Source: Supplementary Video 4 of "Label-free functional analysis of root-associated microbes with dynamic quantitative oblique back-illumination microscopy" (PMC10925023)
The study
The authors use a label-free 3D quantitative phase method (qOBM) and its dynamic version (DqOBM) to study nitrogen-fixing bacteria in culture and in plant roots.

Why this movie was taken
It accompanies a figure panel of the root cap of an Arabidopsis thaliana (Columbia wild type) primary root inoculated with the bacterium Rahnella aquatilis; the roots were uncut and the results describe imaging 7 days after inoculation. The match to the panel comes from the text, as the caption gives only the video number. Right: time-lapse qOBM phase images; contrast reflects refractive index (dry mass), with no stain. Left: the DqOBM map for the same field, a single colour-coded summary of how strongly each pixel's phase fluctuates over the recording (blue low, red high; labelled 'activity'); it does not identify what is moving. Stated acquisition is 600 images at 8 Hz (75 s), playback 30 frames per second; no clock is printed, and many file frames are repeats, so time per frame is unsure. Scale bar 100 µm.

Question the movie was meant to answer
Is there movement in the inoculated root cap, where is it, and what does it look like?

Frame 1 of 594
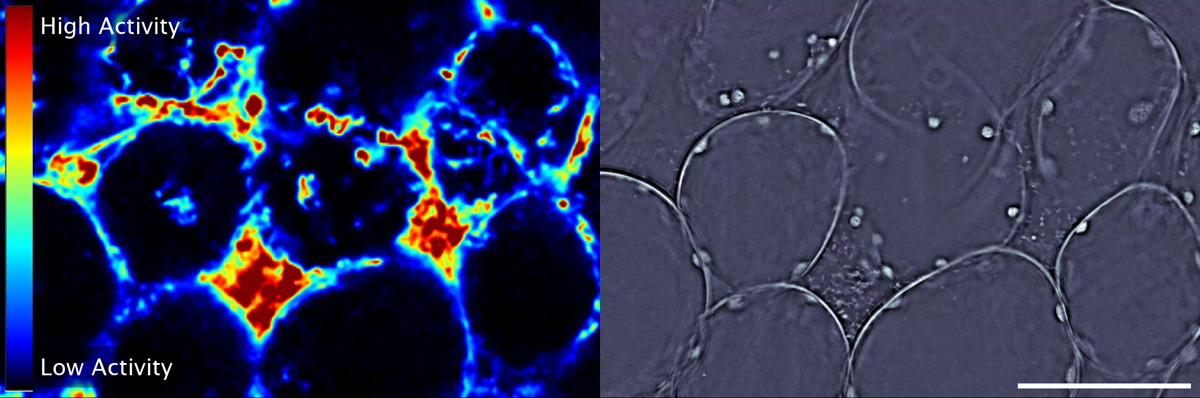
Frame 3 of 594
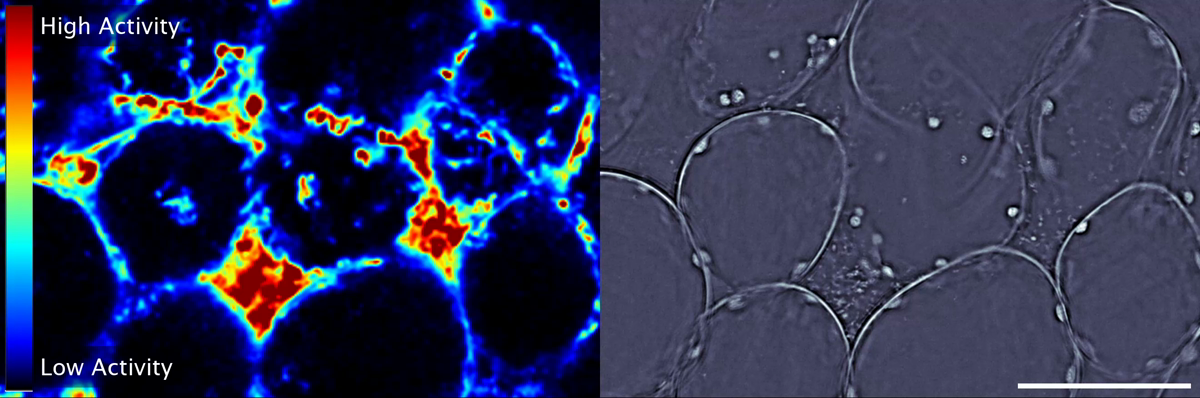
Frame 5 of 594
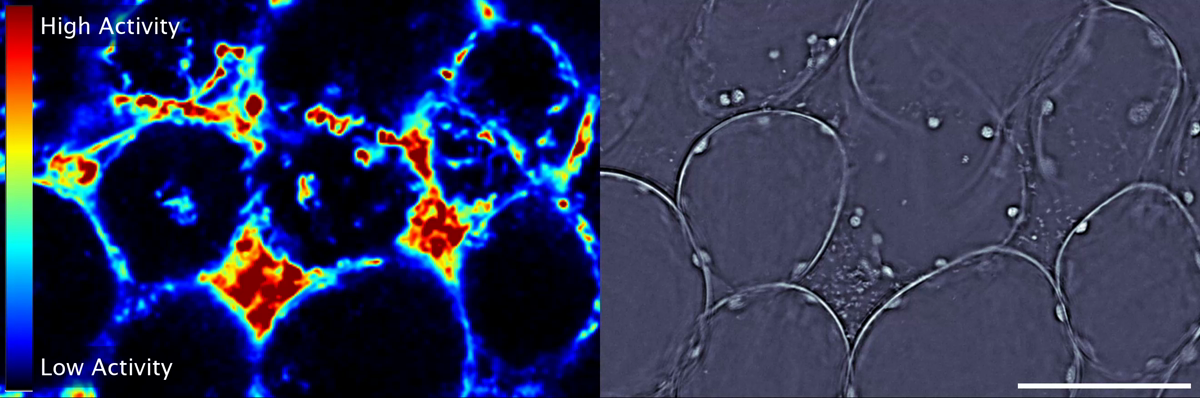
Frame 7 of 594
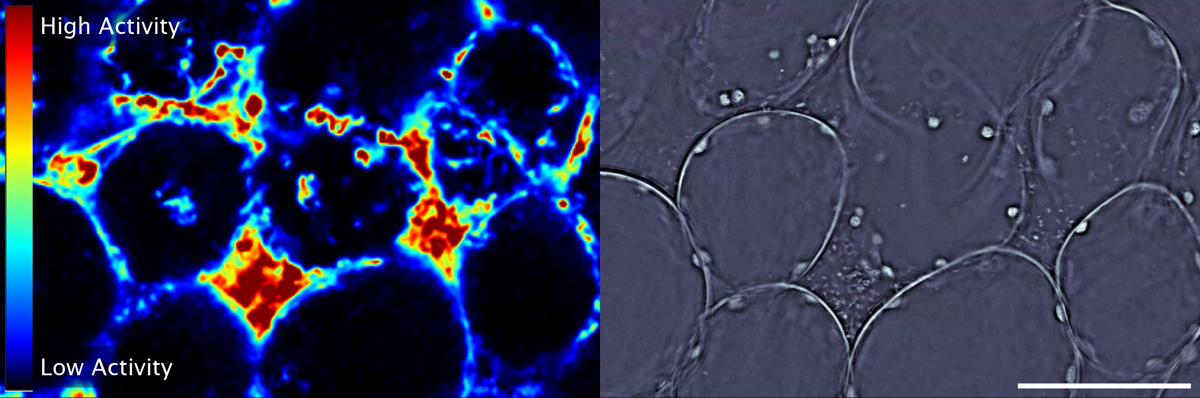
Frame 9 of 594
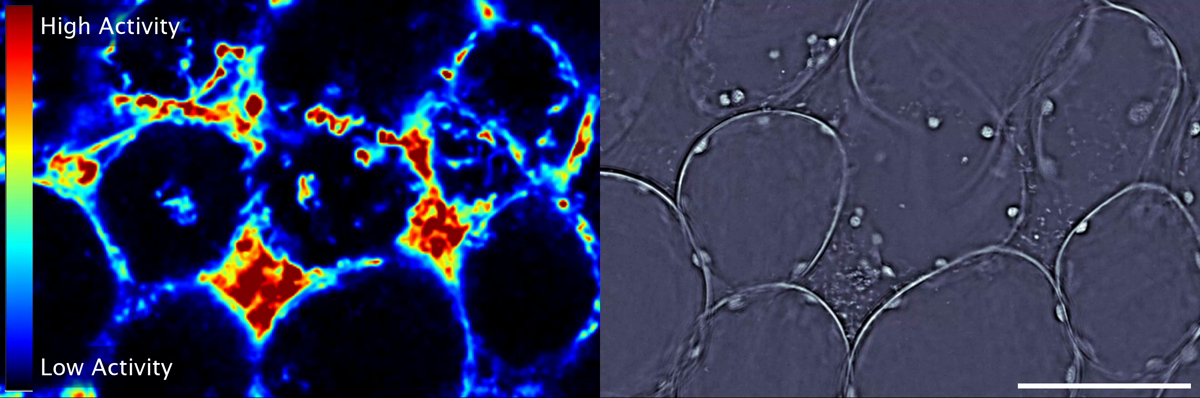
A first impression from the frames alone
A wall-side rod pivots at one spot for most of the movie, becomes a bright dot, then is lost. A rod a few µm long stays within about 3 µm of one point in samples from frame 1 to about 370, nominally over 40 s. Its angle swings back and forth: slanted one way in frames 1-17, nearly horizontal at 34, the other way at 51-101, horizontal again at 135 and 202. Around 303-370 the same spot holds a compact bright dot, as a rod seen end-on would look, and after 370 no comparable bright rod remains there. A free body of this size should diffuse several µm further in that time. Holding the centre or one end while the angle stays free is what attachment by a pole or flagellum would produce; end-on tilting and loss could be a detachment. The notes followed only the first pivot, not this long dwell. Continuity between samples is inferred, and exchange with a neighbouring rod is possible.

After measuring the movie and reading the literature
One rod lingers, tumbles, then slips away
One rod-shaped body, probably a bacterium, stayed within a few micrometres of one wall spot for about 45 seconds while tumbling, then left; it turned and drifted about as fast as a free rod of its size would, so attachment is not shown, though it stayed more tightly than most of its neighbours.

Whether this rod was attached cannot be tested directly here: there is no mutant, label or depth information. One comparison also leans against calling it wholly ordinary. Of 15 bodies fitted in the same way, this rod is the most confined (p = 0.006 over its dwell, 0.04-0.11 over windows as long as the others'); none of the other 14 passes 5%.

The observation itself stands, for 1 rod in 1 movie. One bright rod stays at the upper end of the side wall from frame 1 to about 378, nominally 47 s, with no swap seen and drift at most 0.2 px. Its angle sweeps from about -79 to +78 degrees. Its projected length falls from 6.6 to about 2.5 um as it brightens, then it looks rod-like again, so the dot is best read as an end-on view; a 30% fall in total signal near frame 45-50 is unexplained. It does not vanish: it slides 3.5 um left over frames 363-378 and fades.

The attachment argument was that a free body would have gone much further. With its own diffusion rate, a free rod typically spreads to an rms radius of 2.0-2.3 um; this one reached 1.13-1.18. That is a deficit of two-fold or less in a rod picked because it stayed. Another long rod, in the open corner, stayed within 1.31 um for 240 frames (p = 0.22), though a second wandered 3.6 um. Theory for such a rod in water gives translation 0.15-0.21 um2/s and rotation 0.019-0.053 rad2/s; measured values are about 0.12-0.25 and 0.039-0.059. Rotation is nearer the value for a 4.5 um rod.

A tether at one pole makes a sharper prediction that fails: its still point should lie 2.3-3 um from the centre, and the quietest point is 0.4-0.9 um away; centre movement should be 1.71 um rms, not 1.13. Injected pole-tethered rods were recovered.

A slack mid-body tether or a soft cage remains possible, because sideways spread is narrow and the exit, about 1.9 um/s, beats diffusion (p 0.0003-0.01). Swimming, flow or release would each do; cause is untested.

The paper shows this field as Fig. 6M and its phasor in Fig. S5, with no single-cell track (also 13, 19-21, 39). Coupled turning and drifting of small rods and Brownian-looking bacteria in plants are known. Seen: a long dwell, tumbling, an exit. Not shown: attachment.

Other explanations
Pole tether, about 3%. FOR: polar root attachment is known in other bacteria (listing only). AGAINST: the fixed point should be 2.3-3 um from centre; the best pivot is 0.4-0.9 um away, about the edge of the null for an independently caged centre (-0.91 to +0.90), with a tracker bias of -0.26. A fixed pole predicts centre rms 1.71 um v 1.13 seen; injected pole-tethered rods are recovered. One synthetic rod per condition was tested.
Slack mid-body or long flagellar/adhesin tether, then release, about 15%. FOR: most confined of 15; free angle; abrupt exit; pivot slightly off centre. AGAINST: no fixed point; MSD still rises to 16 s; no steady rotation; free-rod short-time motion. Not excluded.
Gel or crowding cage beyond ordinary hindrance, about 15%. FOR: rods packed just below; plateau in x; most confined of 15. AGAINST: short-time diffusion near the water value; 0 of 14 other bodies significantly confined.
Rods taking turns, about 1%: no swap on full-rate tracking. The 30% signal drop near frame 45-50 is the only hint of a change, with no visible exchange.
Artefact, about 1%: drift at most 0.2 px. Background noise is correlated over several frames, which can bias short-lag D, hence the free-diffusion p values.
Exit cause (swimming, flow, release) is untested: optical flow showed no matching leftward motion below, without a positive control.

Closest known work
Nearest opened: PMC8076158, joint rotation and translation of micrometre rod-like colloids compared with rigid-rod theory, using bivariate-Gaussian orientation. Same physics; differs in being colloids in water. PMC4038436 (opened): small rods and cocci in living banana tissue with Brownian-looking motility; differs in being intracellular, shoot tissue, no rod-angle tracks.
What is left as new: only one rod's angle and position track in an inoculated Arabidopsis root cap.
PMC5491521 (opened): cocci adhering to glass show confined Brownian motion, mostly under 250 nm, much tighter than 1.1-1.2 um here.
PMC6855561 (opened): P. aeruginosa tethered by anti-flagellin spin, attach lengthwise or detach; driven rotation on a slide.
PMC7567819 (opened): R. aquatilis flagellum-dependent chemotaxis and movement along hyphae to roots; no tethering in the passages read.
PMC4046570, PMC12727192 (not opened; listing): polar attachment to plants.

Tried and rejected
Swap of rods: no swap seen. Fixed end: disfavoured by pivot scan with injected controls. Division as cause of shortening: not favoured because the rod later brightens and turns rod-like again, but the 30% signal fall near frame 45-50 is unexplained (defocus likely, untested). 'No unusual confinement': not kept in that form, since the same-type fit ranks the target first of 15, although unselected linker tracks are at chance. Pivoting bar in Video 2: a tapering strand, not a comparable rod. Rotation in the 14 comparison bodies is unreliable for short ones (two gave Dr above 0.6 rad2/s, and two had no usable value), and some share space or time, so 14 tracks are not 14 surely distinct bodies.

